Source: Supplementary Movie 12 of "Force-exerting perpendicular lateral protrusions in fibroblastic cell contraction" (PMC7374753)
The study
The authors culture cells on suspended, fibronectin-coated polystyrene nanofibers (typically about 250 nm in diameter) that stand in for extracellular matrix fibers. They vary the fiber layout and study the extensions that cells make from their sides. Suspended fibers can bend when pulled, so in the study their deflection serves as a force readout.

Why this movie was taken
It tests one of two mixed fiber designs. A region of parallel, aligned fibers lies in the middle, with a crosshatch network (crossing fibers) at either end, and a single cell is attached across all three regions. Phase-contrast time-lapse, one panel, no fluorescent marker; thin dark lines are fibers. The cell type is not stated for this movie; the Methods describe culture of human mesenchymal stem cells. Any black or white arrows were added by the authors to point to protrusions. The printed clock (h:min:s) runs from 00:00:00 to 07:45:00. Scale bar 50 µm.

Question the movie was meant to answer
Where along the cell do protrusions form, and does their form differ between the aligned and crosshatch regions?

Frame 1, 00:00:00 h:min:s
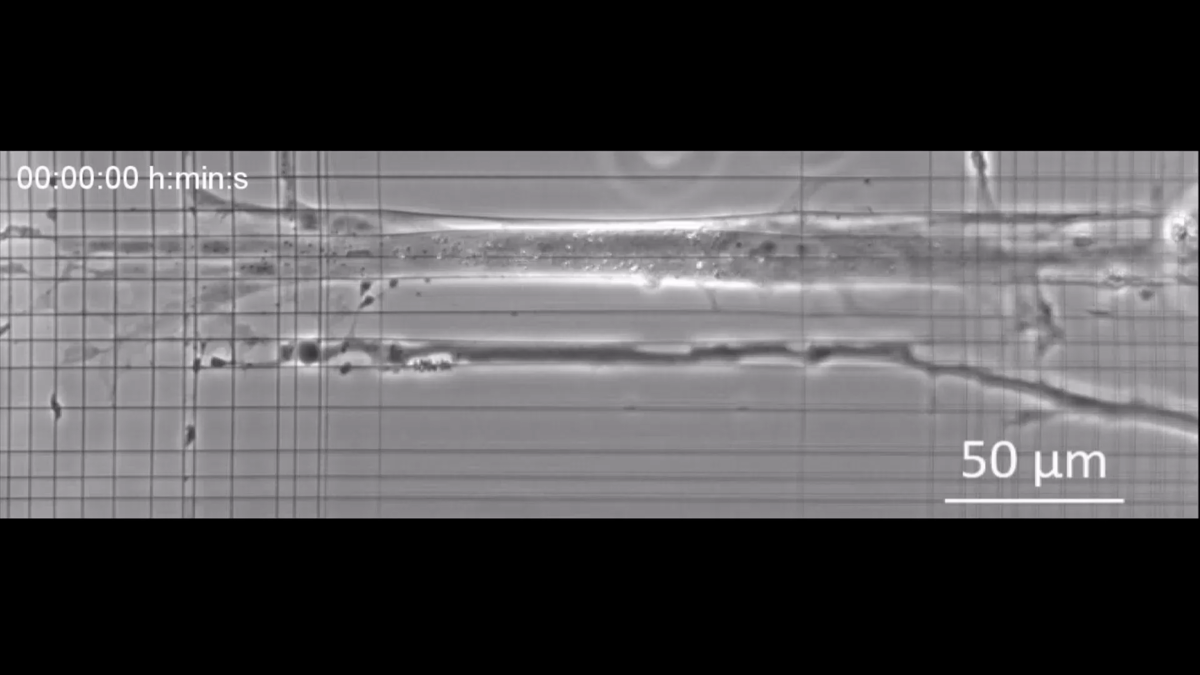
A single, very elongated cell, probably a mesenchymal stem cell, is hung across suspended fibronectin-coated fibers: its central body lies on the parallel array and its ends reach into the crosshatch on both sides. On such fibers, integrin adhesions typically cluster along the cell's edges and ends, and actomyosin stress fibers pull between them. Here the cell appears as a taut strip about 15 µm wide, with granules or vesicles scattered through its body. The fiber along its upper side bows inward toward the mid-body, which suggests the cell is already contracting against it, though one frame cannot exclude a fiber laid down curved.

In the study, lateral protrusions are extensions sent sideways from the cell's flank toward neighbouring fibers. The experiment asks whether local fiber layout, within one cell, sets where they form and what shape they take. Crossing fibers offer a ready track sideways; in the aligned zone a protrusion must bridge an open gap.

At present the mid-body flanks are mostly smooth, with only faint strands leaving the lower edge. The ends are more irregular, with thin, spread material among the crossing fibers. A second, cord-like process, probably from another cell, follows the fibers below, so not every extension nearby can be assigned to the main cell.

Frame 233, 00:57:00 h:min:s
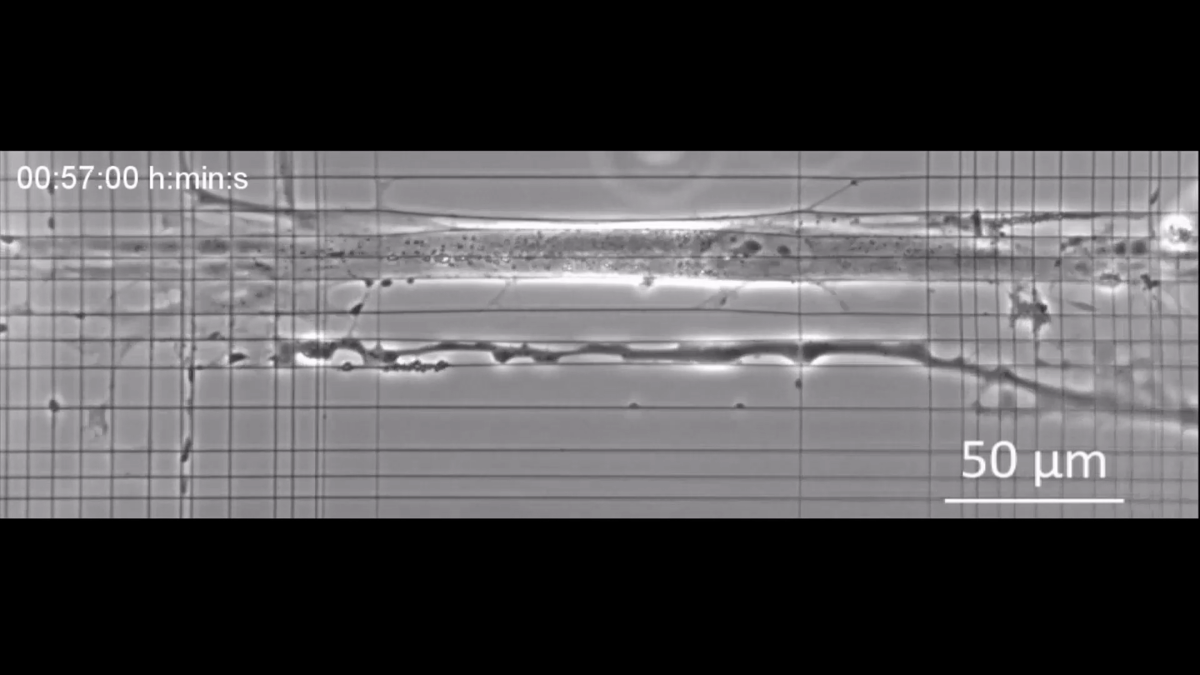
The cell keeps its body taut while its flank probes and pulls sideways through short-lived protrusions, and its nucleoli creep about 4 µm left. The upper fiber stays bowed, consistent with sustained actomyosin pull. In the aligned zone, thin strands cross the gap below. The next fiber bows about 1 µm toward the cell near the arrowed protrusion until about 28 min. The bow there halves abruptly at about 30 min as that protrusion is lost, so an attached protrusion probably pulled and then let go. Some bow remains, now centered far to the left, where a forked strand spans the gap at 37 min: the load has passed to another contact. By 57 min other slender, slanted strands reach the fiber and the bow near the nucleus is back to about 1 µm. Probably actin polymerization drives the strands out, and those that fail to build lasting adhesions retract.

In the left crosshatch, faint, broader material spreads downward among the crossing fibers (arrowed at 46 min), hinting at a sheet-like form there, though its low contrast makes its outline uncertain. The neighboring process also uses a crossing fiber as a track: it sends up a stubby branch by 28 min and has withdrawn it by 57 min.

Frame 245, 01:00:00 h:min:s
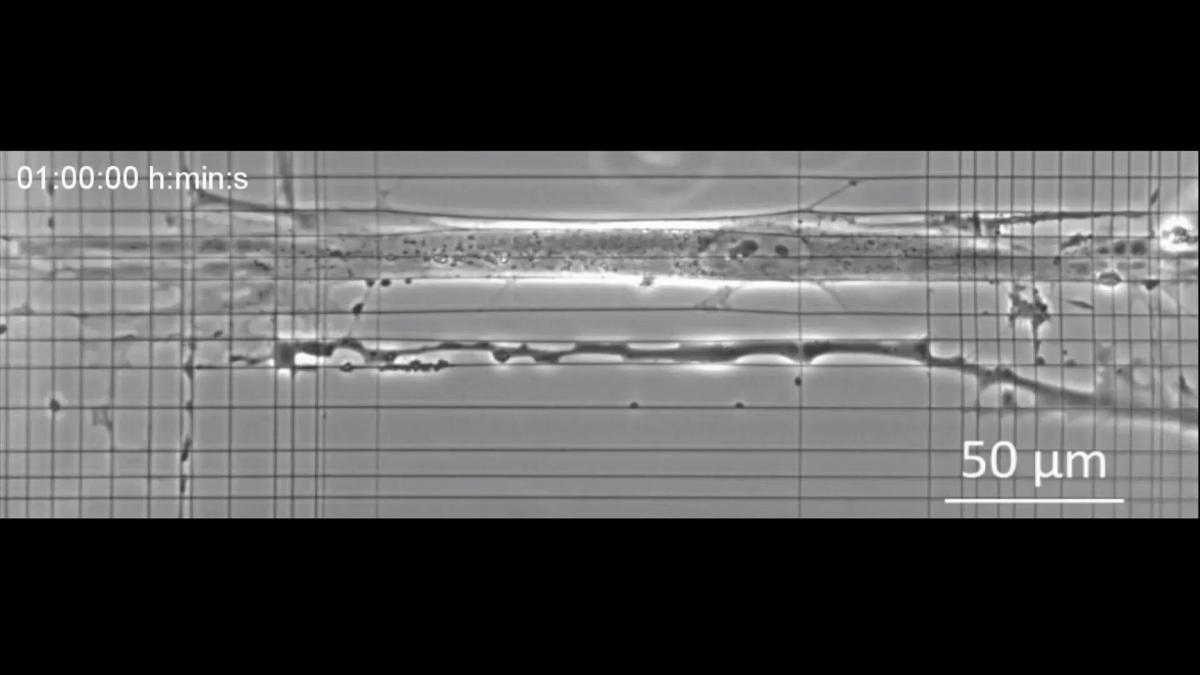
Over these three minutes the main cell keeps its shape and tension: its body stays taut and the upper fiber stays bowed, so the contractile load is not visibly changing. Its flank is livelier. In the aligned zone, one slanted strand that already bridged toward the next fiber thickens and looks more forked or triangular at its base by 60 min. This may mean that actin and membrane are filling in a protrusion that has found an anchor, but the change is small and the fiber shows no clear new deflection.

The neighboring process responds to crossing fibers faster. Its left tip squares off and spans two parallel fibers along a crossing one, and a short spike reappears at its right-hand crossing point by 58 min. The repeat there, after the earlier withdrawal, supports crossing fibers acting as ready sideways tracks, probably by offering continuous adhesion sites.

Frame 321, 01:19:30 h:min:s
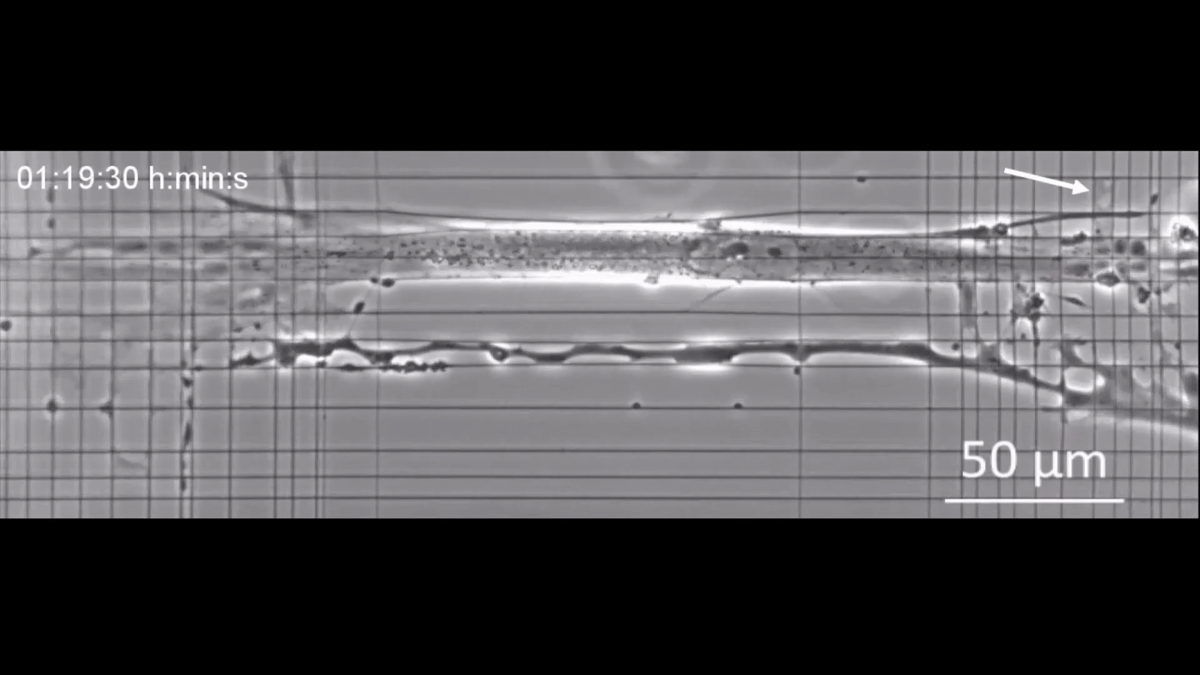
The main cell gives up part of its hold on the upper fiber while its strands below pull and let go. To the right of the nucleus, thin membrane had filled the space between body and upper fiber; it thins from about 65 min and is gone by 71 min, leaving a clear gap. Farther right, material that lay along the upper fiber peels toward the body as a slanted, beaded cord. A long slanted strand above the cell lets go at the same time, between about 70 and 71 min. Probably adhesions there failed and actomyosin drew the margin into the body, although the body itself stays taut. Below, the forked strand's fiber bows further, from about 1.2 to 1.8 µm by 75 min, then springs back by 79 min as the strand becomes a thin remnant: an attachment that pulled and then released.

In the crosshatch, broader forms appear. From about 73 min, a faint protrusion fills spaces between fibers above the main cell's right end (arrowed), and a darker column along closely spaced crossing fibers extends between its lower flank and the neighboring process. That process also sends webbed material up the crossing fibers, leaving window-like openings by 79 min. Probably actin-driven membrane follows several fibers at once and fills between them; ownership is uncertain where the cells meet.

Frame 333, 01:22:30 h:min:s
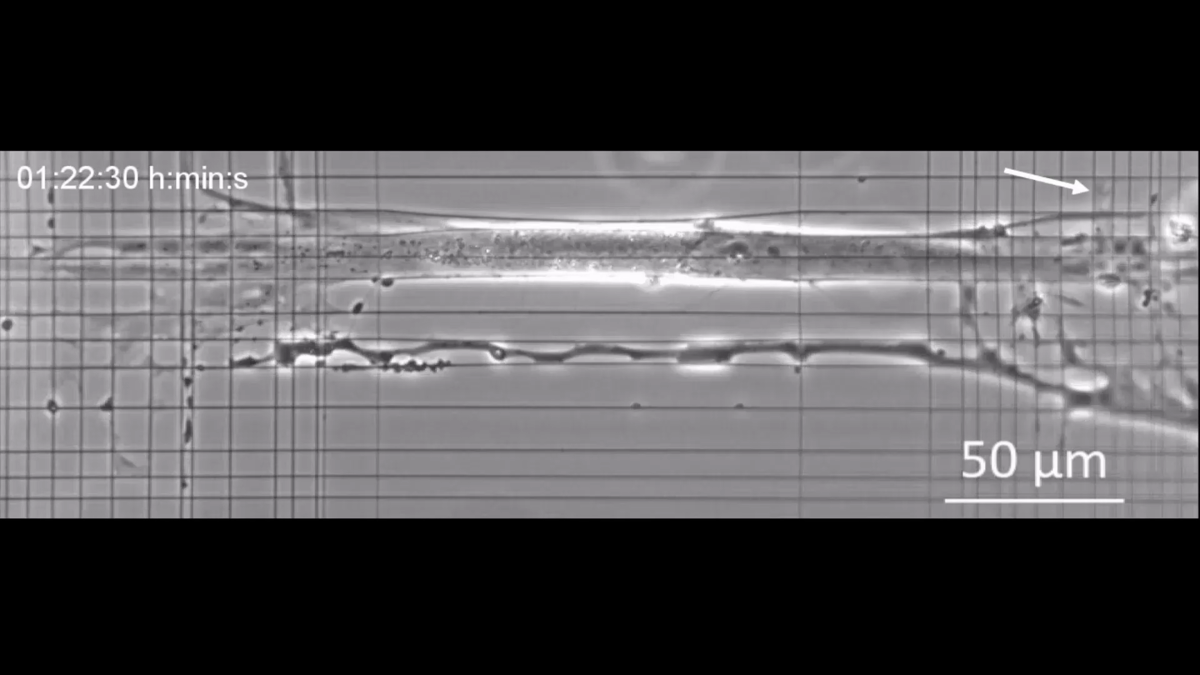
The neighboring process keeps using crossing fibers as tracks, now growing toward the main cell. At the right crosshatch, its web sends a dark tip up one crossing fiber by 81 min, and a thin extension lies above the web along that fiber at 82.5 min. Probably actin polymerization pushes it along a continuous adhesive line, with no open gap to bridge. A small spur on the web's lower side shows at 81 min and is gone 90 s later, so probing here is also short-lived. The webbing around the window-like opening thins on its right, joining the main opening to a smaller one, which suggests the sheet is being drawn into thicker strands along fibers.

In the aligned zone, the main cell's remnant strand fades from view, consistent with finishing its retraction, although a focus shift also softens the fibers and makes granules look bright. That shift makes the fainter column below the cell's right flank inconclusive. The body and bowed upper fiber are unchanged, so tension appears maintained.

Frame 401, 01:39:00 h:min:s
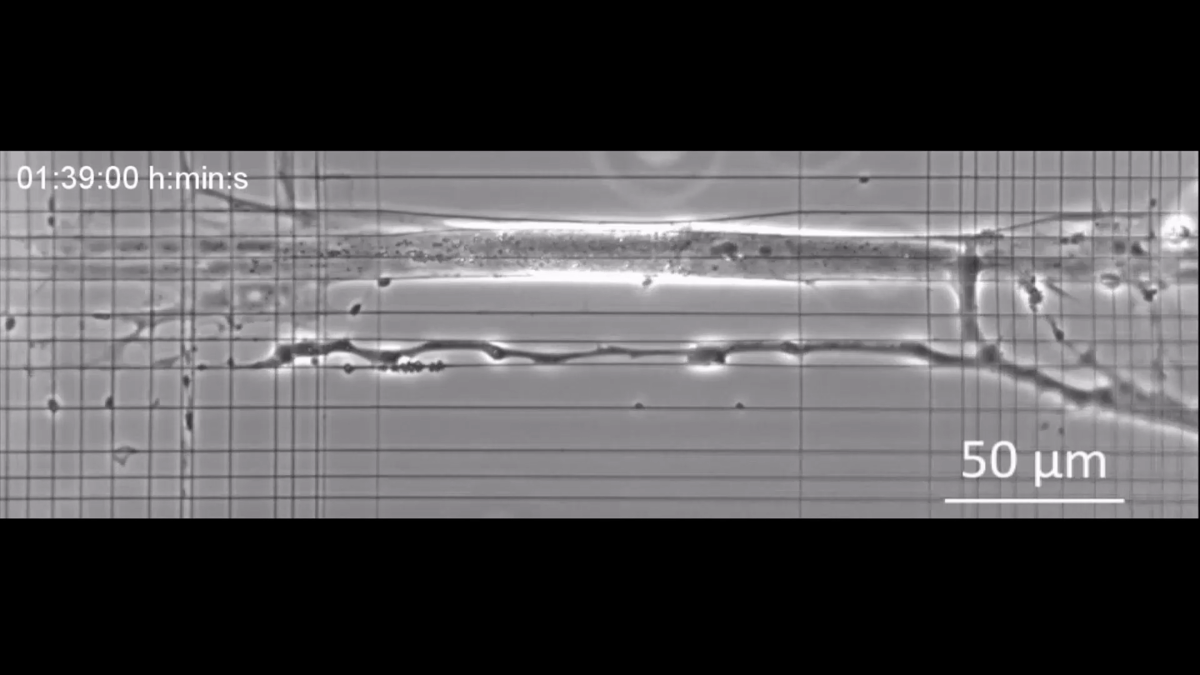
The neighboring process turns one crossing-fiber protrusion into a thick bridge while letting others go. The column on closely spaced crossing fibers darkens by about 93 min, then its upper end advances over or under the main cell, reaching nearly its upper edge by 99 min. Because that end advances away from the neighbor, I now favor the neighbor as its source rather than the main cell's flank as noted earlier, though phase contrast cannot settle ownership. The column's inward-curved sides suggest membrane under tension between adhesions, probably as actin fills it and actomyosin pulls.

Beside it, the neighbor's web opens up and collapses into a thin, slanted strand with a dark node, and a short stub appears around 91 min and is gone by 99. The arrowed protrusion above the main cell's right end shrinks to a small spike by 91–93 min, then disappears. So crossing fibers permit broad growth but do not guarantee persistence. At the left crosshatch, faint webbing with curved edges becomes clearer. The upper fiber stays bowed, so the main cell appears to keep its tension.

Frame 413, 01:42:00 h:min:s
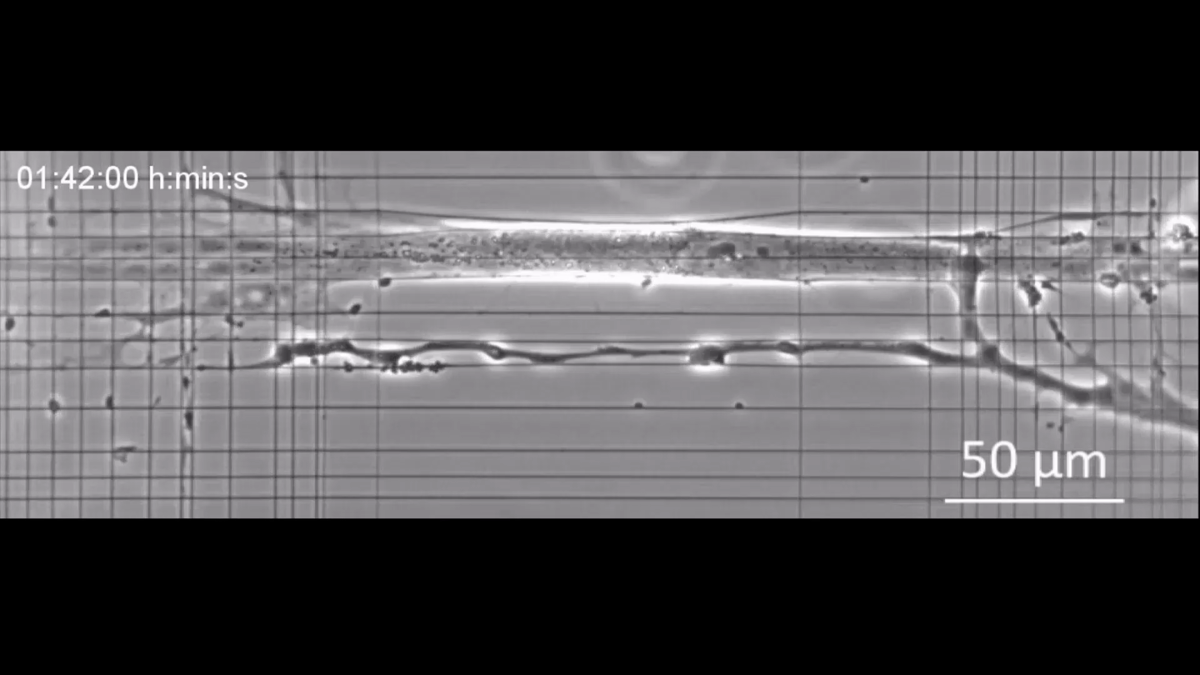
The bridge along the crossing fibers has entered a holding phase. It remains continuous from the neighboring process to the main cell, with concave sides and a flared upper end, and gains no obvious length over these three minutes. This is consistent with adhesions at both ends balancing actomyosin pull along its length, though phase contrast shows neither adhesions nor myosin.

The neighbor's slanted strand is still being remodeled. Its node persists, while the triangular foot where it meets the lower fibers becomes paler and wider by 102 min, with a curved upper edge. Probably thin membrane is spreading between fibers there, although slightly sharper focus exaggerates the change. Beside the clump below the main cell's right end, a thin spike becomes a shorter, darker spur, perhaps retracting.

In the aligned zone, the main cell's lower flank shows at most a faint, short slanted strand around 100 min, with no clear bridge or fiber deflection. The upper fiber's bow is unchanged, so there is no sign that the body's tension has shifted.

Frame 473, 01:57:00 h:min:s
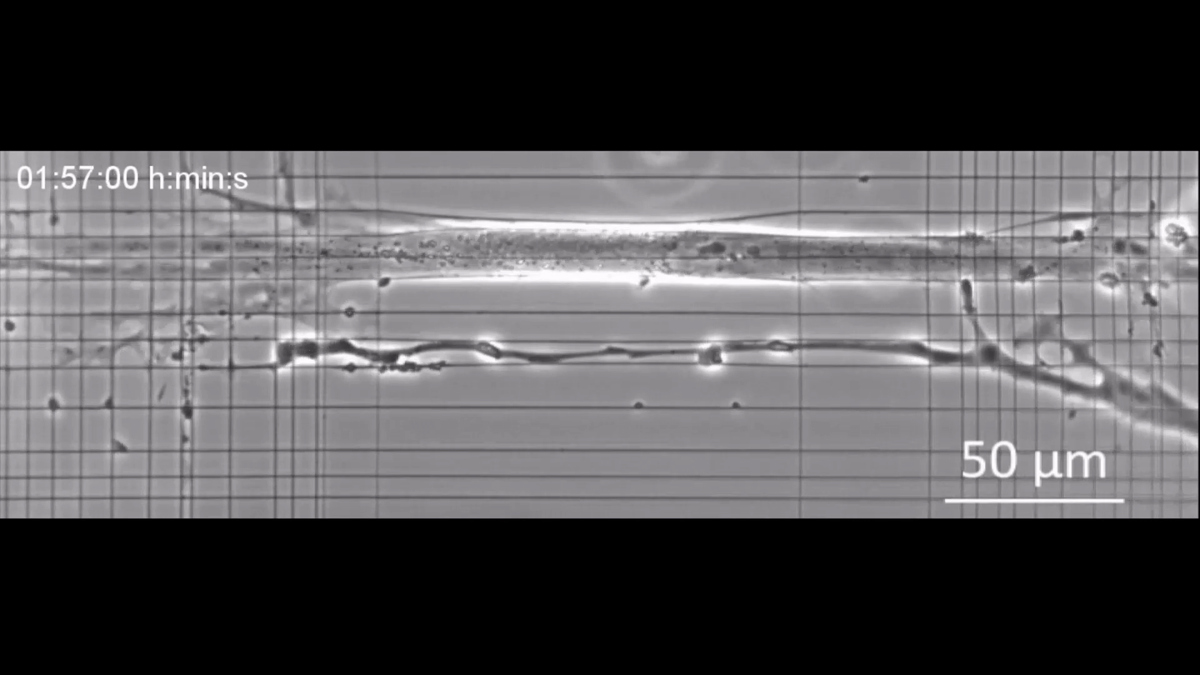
The neighboring process gives up its bridge and reinvests beside it, so the holding phase I described was brief. From about 106 min the bridge's upper end draws back across the main cell, reaching its lower edge by 117 min, while its shaft thins to a curved strand behind a dark, rod-shaped tip. Probably the upper adhesions released and actomyosin pulled cytoplasm into the tip. Withdrawal toward the neighbor supports its ownership of the bridge.

Nearby, the neighbor's web fills a rectangular space between fibers by 105 min as its slanted strand shrinks away. By about 112 min it has sent out looping strands around rounded openings, and thin membrane then fills the upper loop. Probably actin extends along fibers first and a sheet spans between them, recycling membrane and actin locally.

The main cell's body and bowed upper fiber do not shift as the bridge leaves, suggesting the bridge bore little of its load. Its aligned-zone flank remains smooth.

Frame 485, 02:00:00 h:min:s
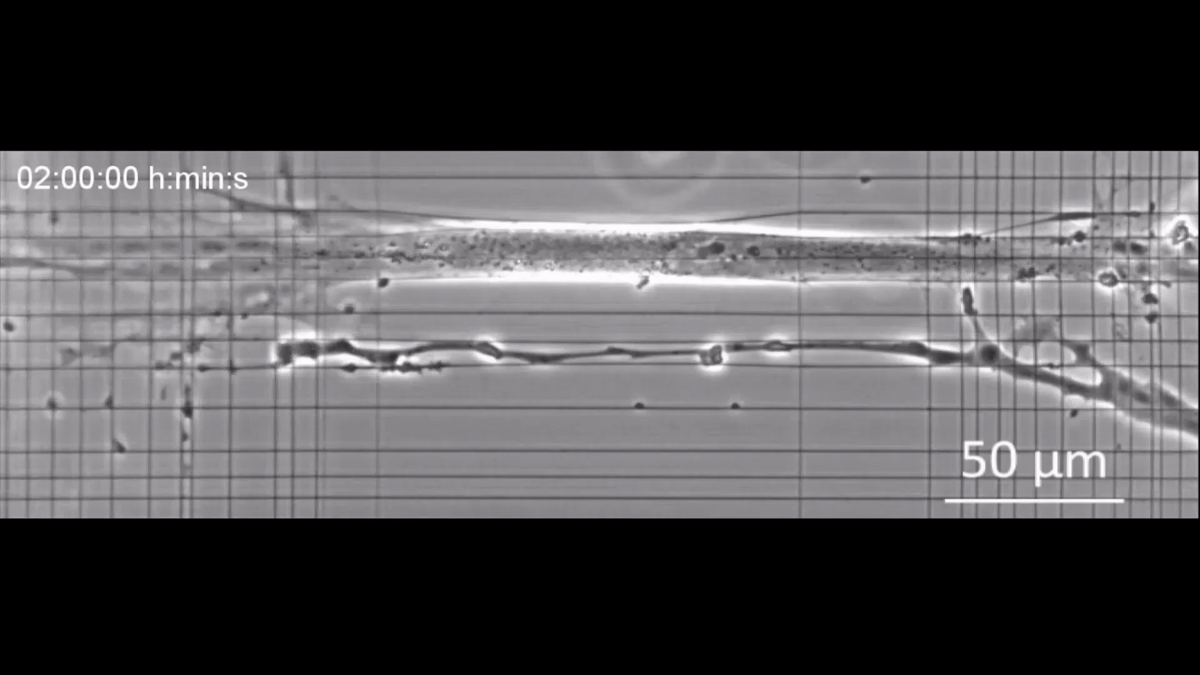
The neighboring process goes on taking up its old bridge while its web spreads beside it. The rod-shaped tip withdraws only about 2 µm more in three minutes and still trails a thin, curved strand, so it has not been rapidly reabsorbed. Residual adhesion to the crossing fibers probably resists actomyosin pull, although slow transport of material through the narrow strand could also hold it back.

By 118.5 min, the web's upper membrane has extended one crossing fiber farther from its base, and by 120 min a thin border closes off a second rounded opening there. This supports the earlier idea that actin-rich strands follow fibers first, leaving gaps that membrane can later fill. The neighbor's lower edge also becomes scalloped, probably as membrane curves between new contacts with fibers.

The main cell's body, bowed upper fiber and smooth aligned-zone flank do not visibly change, so the clear remodeling remains in the crosshatch.

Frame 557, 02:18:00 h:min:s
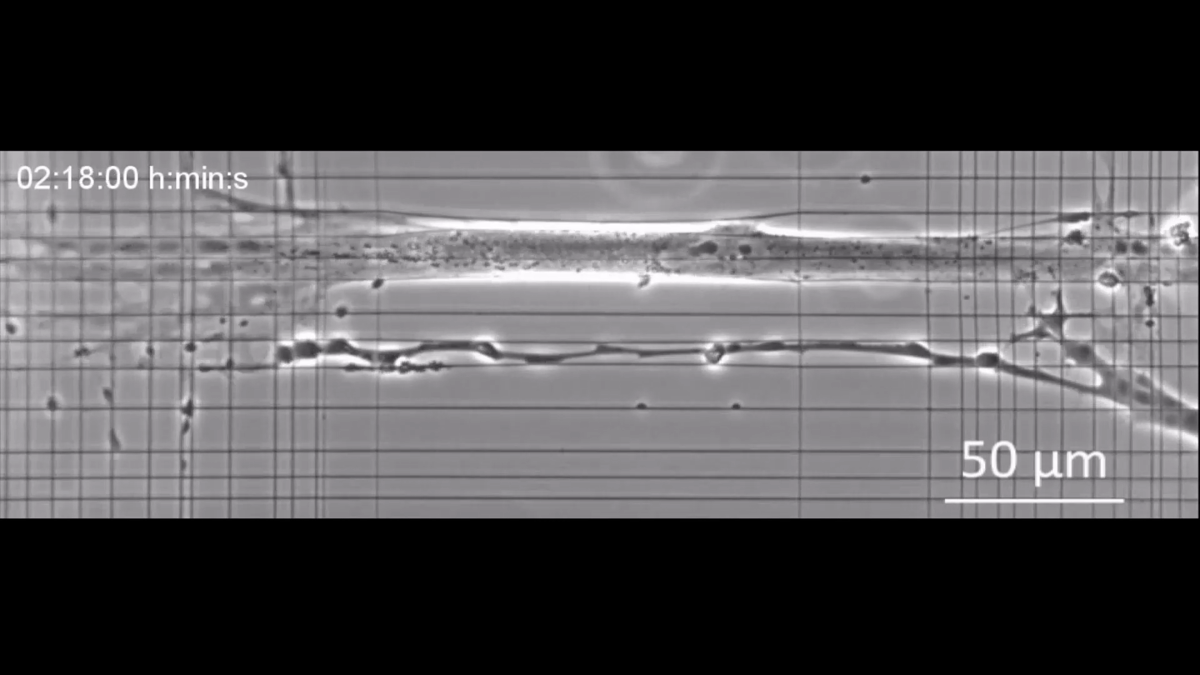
The neighboring process finishes absorbing its old bridge and builds a star-shaped protrusion on the adjacent crossing fibers. The bridge's tip rounds up by 123 min, shrinks by 126 and is gone by 132, while the node at its base looks rounder and darker, then flattens by 135. Cytoplasm probably drained into the node, though the node's own contraction could also round it.

Meanwhile the web's upper membrane condenses into an arched strand by about 129–132 min, probably as actomyosin draws the sheet together. From its apex, a triangular spike climbs a crossing fiber by 135 min. By 138 min it has become a dark hub with thin, pointed arms along crossing and parallel fibers. Fiber intersections thus seem to offer several growth directions at once, and sheet and strand are interchangeable states here.

In the aligned zone, the main cell sends a faint strand from its lower flank to the next fiber at about 126–130 min and loses it by 132 min; the fiber never bends, so it probably formed no firm adhesion. On the opposite side, a low, broad-based bump rises from its upper edge toward the bowed fiber. It persists from about 129 min, possibly an early protrusion, while the body stays taut.

